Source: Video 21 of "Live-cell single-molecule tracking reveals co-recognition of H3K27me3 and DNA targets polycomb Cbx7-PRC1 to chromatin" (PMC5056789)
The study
The authors track single molecules of Cbx proteins, subunits of the Polycomb complex PRC1, in living mouse embryonic stem cells, and test what the histone mark H3K27me3 and other factors do in their binding to chromatin. Ezh2 is the catalytic subunit of PRC2, the complex that makes H3K27me3.

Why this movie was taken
It is the add-back test for the Ezh2 knockout. Ezh2-/- cells stably carry HaloTag-Cbx7 and YFP-Ezh2. HaloTag-Cbx7 is sparsely labelled with the dye JF549, so spots are single Cbx7 molecules; green is a display colour, and the paper describes 552 nm excitation of JF549, not YFP imaging. Inclined (HILO) illumination, 100x objective plus 2.5x magnification, single panel. 500 frames of 30 ms with no dark interval, printed clock 0 to 14970 ms. Scale bar 2 µm. No nuclear outline is marked.

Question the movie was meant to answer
How do individual Cbx7 molecules move in Ezh2 knockout cells given YFP-Ezh2, and what share of them are stationary or mobile?

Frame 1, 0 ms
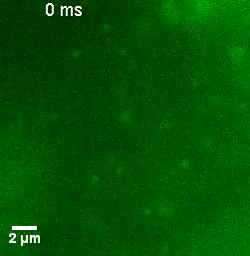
Cbx7 is the chromatin-reading subunit of one class of PRC1 complexes, which help mouse embryonic stem cells keep developmental genes silent. In vitro its chromodomain binds H3K27me3, the mark PRC2 makes through Ezh2, and other work indicates that its contacts with DNA and PRC1 partners also contribute to binding. A Cbx7 molecule is thought to alternate between diffusing through the nucleus and pausing on chromatin. Here the Ezh2-/- cells have been given YFP-Ezh2, so the test is whether restoring the enzyme restores Cbx7 capture; neither YFP-Ezh2 nor H3K27me3 is seen directly.

At the start, only a sparse sample of the Cbx7 pool is visible: roughly half a dozen compact spots, probably single HaloTag-Cbx7 molecules, lie micrometres apart. A freely diffusing protein at a few µm²/s would move over half a micrometre in 30 ms and smear, so the compact spots are candidates for bound or slow molecules. The few broader, fainter patches could be moving Cbx7 or molecules out of focus. The uneven haze, strongest at one corner, probably mixes out-of-focus and fast Cbx7 with cell background. With no nuclear outline, nuclear position is assumed, and one frame cannot give bound or mobile shares; persistence in place over the following frames will separate them.

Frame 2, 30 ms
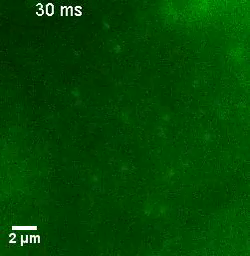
Cbx7 appears to be a mixed population in the rescued cells: some molecules hold their place while others move within a single 30 ms frame. At least three compact spots, one near the top of the field and two in the lower half, reappear within about 0.1 µm, as expected for Cbx7 held on chromatin, although two frames cannot exclude slow diffusion. Two others have possible successors about 0.4 and 0.5 µm away; if each pair is one molecule, the steps fit diffusion at roughly 1 to 2 µm²/s.

The bright spot in the lower right fades almost to background, but a faint signal stays at its site, so this molecule more likely dimmed or lost focus than left. A second spot is now clear about 1.3 µm away. One molecule making that step would need roughly 15 µm²/s, so two different molecules are more likely. An upper-left spot also dims in place. A new spot in the left half probably entered focus or slowed enough to be resolved. The broad patch beside a persistent spot is now more compact, consistent with slowing or refocusing.

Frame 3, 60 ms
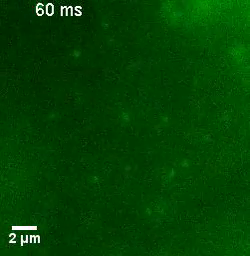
Several Cbx7 molecules appear to stay on chromatin through this interval while others turn over around them. Spots near the top, in the lower left, and at the bottom right of centre reappear within about 0.1 µm. An effective diffusion near 0.1 µm²/s or less would fit chromatin-bound Cbx7 better than free diffusion, though localisation error contributes. Two others shift by about 0.2 to 0.3 µm, which could be slow or transiently interacting molecules, or just noise in dim spots.

The lower-right molecule that faded at 30 ms is bright again within about 0.1 µm of its first position, while the spot beside it is still present about 1.3 µm away. Seeing both at once shows directly that they are two molecules, and the return to one place favours a dim dye state or focus change over release. The upper-left spot recovers in place in the same way. The spot beside the lower-right one is now elongated, perhaps because Cbx7 moved during the exposure or a second molecule overlaps it.

Two compact spots, one in the upper centre and one in the left half, have vanished; single losses cannot separate unbinding from bleaching, blinking or focus exit.

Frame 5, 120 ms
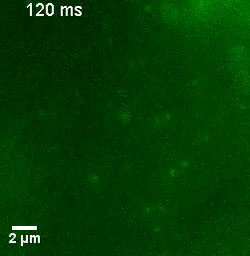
Cbx7 now separates more clearly into molecules that hold their place and others that pass through. Five spots, including the central one, the lower-left one and the lower-right pair, reappear within about 0.1 to 0.2 µm over 60 ms. That corresponds to an effective diffusion of about 0.1 µm²/s or less, as expected for Cbx7 riding on slowly moving chromatin, though localisation error contributes.

The lower-right pair again looks like two molecules: both stay about 1.2 to 1.3 µm apart, and the elongated member becomes compact again without moving. Its neighbour dims at 90 ms and brightens in place, so brief dimming need not mean release.

The two spots near the top also dim together at 90 ms, but a faint trace stays at each site through 120 ms. They may still be bound, with the dyes dim or the upper region slightly out of focus. One lower-right spot appears only at 90 ms; another, at 120 ms, is over 4 µm away, too far to be the same molecule. Such short visits fit mobile Cbx7 crossing the focal plane. The right-of-centre spot shifts about 0.3 µm beside a faint companion, so its identity is uncertain.

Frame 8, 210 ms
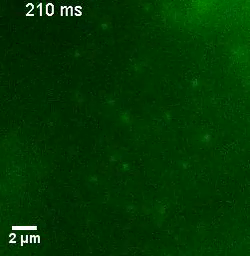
Some Cbx7 molecules stay captured through another 90 ms while the visible set changes around them. The central and lower-left molecules and one of the lower-right pair remain within about 0.15 µm, far less than free diffusion would give, so they are probably chromatin-bound. The other pair member is gone by 210 ms after dimming; release, bleaching or focus exit could each explain this.

The two upper-left molecules are bright again from 150 ms at the sites they held in the first frames, so their dimming at 90 and 120 ms was temporary, and both flicker again here. Dye blinking or slight focal drift explains this better than two releases and two recaptures at the same places. The right-of-centre molecule almost fades, then returns within about 0.1 µm of its place at 120 ms, which favours one nearly fixed Cbx7.

More compact spots are visible at 210 ms, but two on the right brighten where faint signal already lay. Another, below centre, sharpens near an earlier diffuse patch and could be slowing or refocusing Cbx7. This is not evidence of increased binding.

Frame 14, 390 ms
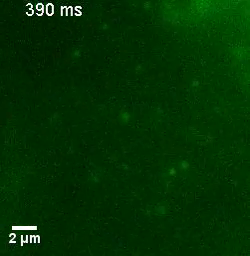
Part of the Cbx7 pool stays put through another 180 ms. The central molecule, the upper-left pair and one lower-right molecule end within about 0.1 µm of where they began, an effective diffusion near 0.01 µm²/s. That fits Cbx7 riding on chromatin.

Beside the lower-right molecule, a diffuse signal appears at 240 ms. From 270 ms it holds about 1.2 µm away, flickers, and is compact and bright by 390 ms. This could be mobile Cbx7 being captured, or the lost pair member returning from a dim state or from out of focus.

The faint right-of-centre signal shifts about 0.7 µm by 240 ms, then stays there and fades. Two molecules, or one that hops and rebinds, explain this better than the single nearly fixed Cbx7 I favoured earlier. On the right, another signal smears and shifts between frames, as mobile Cbx7 would.

The molecule below centre fades gradually and remains faintly in place, so focal drift is more likely than release.

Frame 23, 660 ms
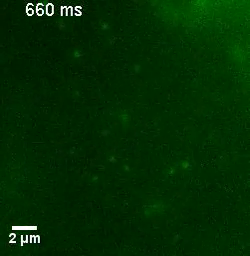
Several Cbx7 molecules hold their sites for another 270 ms, even when their signals drop out along the way. The upper-left pair, the lower-left molecule and the lower-right pair end within about 0.1 µm of where they began, an effective diffusion of roughly 0.01 µm²/s, as expected for chromatin-bound Cbx7.

The lower-right pair dim at different times: one falls close to background at 480 ms, the other at 540 ms, and both are back in place by 570 ms. With such sparse labelling, dye blinking is likelier than release and rebinding at the same site; focal drift would tend to dim both together. This makes recovery from a dim state the better reading of the partner's earlier return.

Below the centre, a molecule becomes steady from 540 to 660 ms at a place where faint signal had already flickered at 210, 360 and 450 ms, so a bound molecule recovering or coming into focus is likelier than a fresh capture. Another, seen only at 540 ms nearby, may be mobile. The right-hand molecule, steady from 390 to 600 ms, is no longer detectable, and the central one is fainter and blurred; release, bleaching, blinking or focus loss remain possible.

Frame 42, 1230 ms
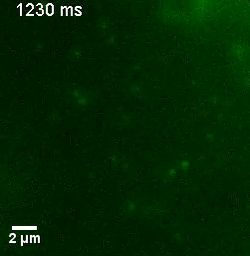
Bound Cbx7 is now holding its sites for more than a second. The upper-left pair and the lower-right pair end within about 0.1 µm of their places 570 ms earlier, an effective diffusion below 0.01 µm²/s. Localisation error limits that value, and chromatin would probably carry them about this little.

The left member of the lower-right pair fluctuates in brightness without disappearing, while the right member drops almost to background at 1110 ms and is back by the next exposure, again as expected for a blinking dye. The right-hand molecule missing at 660 ms is back at its site from 690 ms. Two molecules below the centre also keep their positions while flickering, so both are probably bound.

The lower-left molecule drops sharply after 900 ms, leaving only a faint signal that recurs at its site. The blurred central signal instead fades gradually, more like axial drift or several dyes than one abrupt bleaching or release. On the left, two spots about 0.8 µm apart brighten where faint signals had already appeared, so new capture is uncertain.

Near the bottom, Cbx7 is visibly mobile: from 990 ms a compact spot can be followed in nearly every exposure, wandering about 1.4 µm in 0.3 s. Its steps fit roughly 1 to 2 µm²/s, slower than free diffusion, as hindered or transiently interacting Cbx7 might move.

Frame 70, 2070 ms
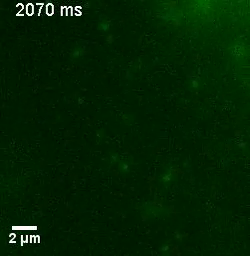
Stable Cbx7 binding now extends to roughly 2 s for the longest-held molecules, while some long-lived signals flicker. Five Cbx7 molecules, two at the upper left, one at the upper right and the two below centre, end within about 0.15 µm of where they stood 840 ms earlier. Chromatin would probably carry bound Cbx7 about this far.

In the lower-right pair, the right member holds its site but dims at times from 1800 ms and is weak at the end. The left signal smears at 1380 ms and returns to its site, then at 1980 to 2040 ms resolves into two spots about 0.6 to 0.8 µm apart, seen in the same exposures. At 2070 ms only the farther one is bright. So two Cbx7 molecules share this area and blink or dim in turn; one molecule hopping is not needed, and my single-blinking-dye reading was too simple.

On the left, both members of the close pair stay in place; one disappears at 2070 ms straight after a bright exposure, which is more like a blink than drift out of focus. Nearby, a spot shifting about 0.7 µm within 120 ms fits mobile Cbx7, if one molecule. Because dye loss also ends tracks, 2 s is not a residence time.

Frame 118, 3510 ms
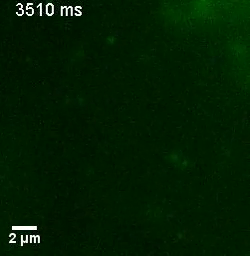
Some Cbx7 stays on chromatin beyond 3 s, while the visible sample thins around it. The right member of the lower-right pair remains within about 0.15 µm of its site, so its earlier fading was temporary, through blinking or focus change. A left-side molecule also flickers but holds its site throughout. An upper-left molecule brightens, is dark from 3000 to 3330 ms, then returns within about 0.15 µm, which a dye dark state explains more simply than release and rebinding.

Next to the fixed right member, another Cbx7 molecule changes place slowly and in stages. Starting at the left pair site near 2520 ms, it creeps about 0.6 µm, pauses for roughly 250 ms, moves on, and from 3210 ms stays about 1.2 µm from its start. Its neighbour stays put, so the whole nucleus is not drifting, and a second signal remains near the starting site, so these are separate molecules. Loosely or repeatedly bound Cbx7 would move like this, although handover between molecules cannot be fully excluded.

The two molecules below the centre hold position until lost separately, the first by 2550 ms and the second by 3030 ms. The upper-right one is gone by 2550 ms. Bleaching probably contributes, so fewer visible spots do not show weaker Cbx7 binding.

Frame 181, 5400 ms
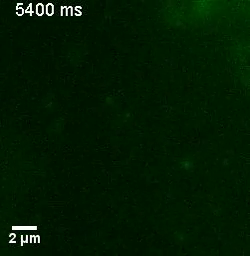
One Cbx7 molecule appears to have stayed on chromatin for more than 5 s. The right member of the lower-right pair is visible in almost every exposure, fading for about 0.15 s around 4.8 s but never lost for more than a single exposure, and it stays within about 0.2 µm of its earlier place. With no real gap, one bound molecule explains it better than successive binders. Its partner is not seen after 3570 ms, through bleaching, release or focus exit.

Other Cbx7 signals recur at fixed places. The upper-left one comes in bursts, the longest from 4500 to 4770 ms, each within about 0.1 µm, with a last burst ending near 5100 ms. Blinking, or Cbx7 repeatedly binding the same locus, are both possible. The central signal, weak but almost always present at its site since the start, brightens somewhat and holds within about 0.2 µm, so it is probably bound.

The left-side molecule seems stretched at 3840 ms because other Cbx7 molecules pass it: one signal lies beside it at 3780 to 3870 ms, others are up to about 2 µm away by 4050 ms, and the molecule itself does not move. It is lost by 4350 ms. Bound and mobile Cbx7 are thus seen side by side.

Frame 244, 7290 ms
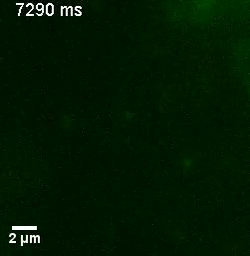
Chromatin appears to hold one Cbx7 molecule for more than 7 s. The right member of the former lower-right pair ends within about 0.1 µm of its place 1.9 s earlier, so its effective diffusion is at most a few thousandths of a µm²/s, too slow for free Cbx7, and it never drops out for more than one exposure. The central molecule also looks bound: it is lost for two exposures at 6360 ms and recovers within about 0.1 µm, most simply by blinking.

About 2 µm from the central molecule, Cbx7 seems to be captured and let go. A diffuse signal moves about from 6030 ms, then at 6720 ms condenses into a compact bright spot that stays within about 0.15 µm until 6930 ms, apart from one smeared exposure. By 6990 ms it is blurred and displaced again. If one molecule, it paused for about 0.2 s, as a short chromatin contact would look; refocusing of a slow molecule is the main alternative.

Other Cbx7 signals are brief and mobile: an upper-left one shifts about 1 µm between 5640 and 5700 ms, and one near the upper-right haze is gone by 7290 ms. Two fainter signals, at the right and near the bottom, flicker at fixed sites throughout. Bleaching has probably removed many labelled molecules, so the few survivors do not give the bound share.

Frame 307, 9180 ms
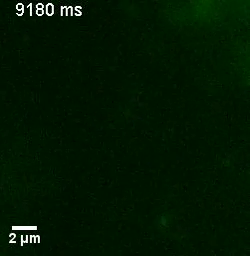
The longest-held Cbx7 signal ends here, while another bound molecule persists. The lower-right molecule, followed from the first frame, drops to background in a single step after 7410 ms and is not seen again. One-step loss fits bleaching or release of one labelled molecule and not slow focal drift.

The central site stays occupied to the end of the interval, within about 0.2 µm and without a gap longer than an exposure; its dimming at 9180 ms leaves a faint signal in place. It has now carried signal for about 9 s, although its brighter start may have included more than one dye. A faint signal at the right, flickering at one site since about 2 s, stands out more from about 8.5 s, so it is probably another bound molecule.

Other Cbx7 moves. One molecule near the top travels about 1 µm within 60 ms near 7.6 s, then is seen again near its new place until 7920 ms. One at the upper left wanders over about 1.4 µm between 7920 and 8100 ms. Near the bottom, a spot appears at 8700 ms and travels about 1.5 µm in 150 ms, in steps fitting roughly 1 to 2 µm²/s; from 9060 to 9180 ms a spot there stays within about 0.4 µm. Hindered or intermittently bound Cbx7 would move like this.

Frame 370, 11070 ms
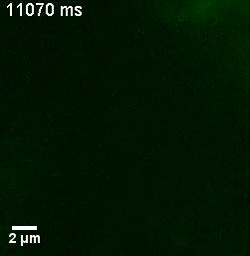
Chromatin probably holds the central Cbx7 molecule through the first part of this interval. After the dim exposure at 9180 ms it is bright again 30 ms later and stays within about 0.15 µm, with no more than single-exposure dips, until it is lost after 10,020 ms. Signal has been present at this site for about 10 s since the start, with gaps of at most three exposures, so blinking of a bound molecule is the simplest reading, though another Cbx7 binding the same locus would look alike. The faint right-hand signal keeps its place until about 9.8 s, roughly 8 s of flickering at one site.

Near the bottom, Cbx7 is less fixed. A signal stays within about 0.5 µm from 9420 to 9600 ms, reappears about 1 µm away by 9750 ms, and another is held loosely in the same area from 10,350 to 10,740 ms. One intermittently bound molecule or several visiting in turn could do this.

After a brief spot at 10,860 ms no clear single molecule remains by 11,070 ms, while the haze persists. Bleaching of the sparse dye probably contributes, so this does not show that Cbx7 has left chromatin.

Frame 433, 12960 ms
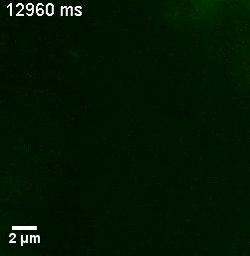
Almost no labelled Cbx7 remains to be followed for most of this interval: from 11,100 to 12,750 ms no clear single molecule stands out, and neither the central nor the lower-right molecule is seen again at its site. Their long absence makes bleaching or release likelier than another short blink, but still cannot separate the two. Unlabelled Cbx7, presumably most of the pool, could go on binding and leaving chromatin unseen.

Then one Cbx7 molecule appears at the upper left. It is weak in the exposure at 12,780 ms, fully bright and compact at 12,810 ms, and stays within about 0.1 µm through 12,930 ms, as bound Cbx7 would. No approach is seen, so a bound molecule whose dye left a dark state is as plausible as capture of one arriving from out of focus. At 12,960 ms the signal is fainter and stretched over roughly 0.8 µm for one exposure, perhaps a brief loosening of its hold or movement of the dye mid-exposure.

The corner haze persists although most spots have gone, so it probably includes cell background or a larger out-of-focus source. This late sample is too depleted to estimate bound and mobile shares or to judge the YFP-Ezh2 rescue.

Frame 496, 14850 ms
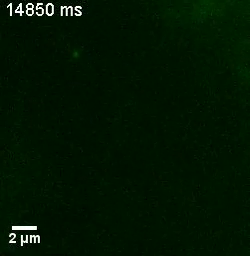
Chromatin most likely holds the late upper-left Cbx7 molecule through this interval. After the single stretched exposure at 12,960 ms it is compact again 30 ms later at the same place, and it stays within about 0.25 µm to 14,850 ms, an effective diffusion of about 0.01 µm²/s or less. Unbound Cbx7 would have crossed several micrometres or left focus. The return to the same place shows the stretched exposure was not departure.

Its position creeps about 0.2 µm to one side after 14 s, a shift that slow chromatin or nuclear movement could give. The signal disappears for one exposure at 14,310 ms and is back in place by the next. A blink explains this best, and the all-or-none drop points to one labelled molecule.

Two spots near the top edge, each seen for one exposure at 14,070 and 14,220 ms and about 1.2 µm apart, could be one or two mobile Cbx7 molecules. This late binder shows that the sparse earlier field reflected lost label more than an inability to bind. Judging the YFP-Ezh2 rescue still needs many tracks compared with Ezh2-/- cells without it.

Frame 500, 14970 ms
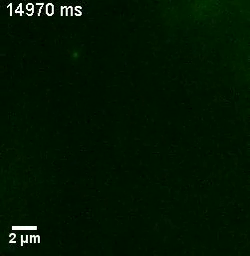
Chromatin most likely holds the late Cbx7 molecule through to the end of the movie. It stays within about 0.1 µm of its site, disappears completely for one exposure at 14,940 ms, and is back at the same place and similar brightness 30 ms later, just as it did around 14,310 ms. A blink of its JF549 dye explains this best: freely diffusing Cbx7 would typically wander several tenths of a micrometre in that time, and focal drift would not be so abrupt. Immediate rebinding at the same site cannot be fully excluded. The all-or-none drop also supports a single labelled molecule.

The signal at this site now spans about 2.2 s from 12,780 ms, cut off by the end of recording, so 2.2 s is a minimum if this is one molecule. Tracking that allowed no gaps would split this track and underestimate binding.

The movie as a whole shows both long-held and mobile Cbx7 in the rescued cells. Their shares, and how far YFP-Ezh2 restores binding, need many tracks compared with unrescued Ezh2-/- cells.

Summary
Cbx7 helps PRC1 find chromatin in mouse embryonic stem cells, probably by alternating between diffusion and capture through H3K27me3, DNA and PRC1 partners. Adding YFP-Ezh2 to Ezh2-/- cells should restore the enzyme that makes this mark, though neither YFP-Ezh2 nor the mark was seen. From the first frames, several Cbx7 molecules held within about 0.15 µm while others jumped, smeared or appeared briefly. Most early losses were short dips followed by return to the same site. One lower-right molecule stayed from the start until a one-step loss after 7410 ms, missing only single exposures. A central site carried signal for about 10 s, with gaps of at most three exposures. Between them, mobile molecules moved at roughly 1 to 2 µm²/s, and one seemed to pause for about 0.2 s near 6.8 s before moving on. Visible molecules thinned, and almost none remained from 11,100 to 12,750 ms, probably largely through bleaching. A late upper-left molecule then held from 12,780 ms to the end with two one-exposure blinks. Loss of spots therefore does not mean loss of binding, and visible durations are not residence times.

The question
Partly answered. Individual Cbx7 molecules were stationary (effective diffusion near 0.01 µm²/s or below), slowly mobile, or seen too briefly to follow. In the first 6 s, about 60% of clear spots had a spot within 0.2 µm in the next exposure, and about a third still had one there 1 s later. These are not population shares: fast molecules blur and escape detection, and long-lived ones are counted repeatedly. Many-cell tracking in wild-type cells put Cbx7 at about 40% bound, 40% in confined and 20% in free diffusion (PMC5970213), while tagging the endogenous gene gave 18% bound (PMC7873255).

Whether YFP-Ezh2 restores binding is not answered. In the same study's single movie of Cbx7 in unrescued Ezh2-/- cells, fewer spots recur (about 45 to 50%), and in its wild-type movie more do (about 70 to 75%), which is the order a rescue predicts. But this is one field each, with different spot density and brightness. The unrescued movie also has tracks of several seconds, and even the HaloTag-NLS movie has a spot lasting about 4 s, so long-lived spots alone are not evidence of rescue.

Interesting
1. Long Cbx7 binding may not need H3K27me3, with the mark mainly raising how often binding starts. Seconds-long tracks occur with and without YFP-Ezh2, and removing SUZ12 lowered binding frequency but not stability of canonical PRC1 (PMC7873255). Moderate confidence as a general idea, low from these movies. Test by counting new captures per mobile molecule, with bleaching correction, in unrescued and rescued cells.

2. A lower-right Cbx7 molecule moved about 1.2 µm in stages from 2520 to 3210 ms, with pauses, while its neighbour stayed fixed. This could be the confined class, sampling nearby chromatin between short contacts. Low to moderate confidence, since neighbouring molecules overlap. Test with sparser labelling, chromodomain mutants and DNA-contact mutants.

3. An upper-left site held from 0 to beyond 2 s lies near the late molecule's position. It could be a repeatedly used Polycomb locus. Low confidence: the late molecule appeared about 0.3 µm away and only later crept closer, and other long-held sites moved by 0.2 to 0.4 µm over the movie. Test by co-imaging a PRC1 or locus marker, with a no-HaloTag dye control.

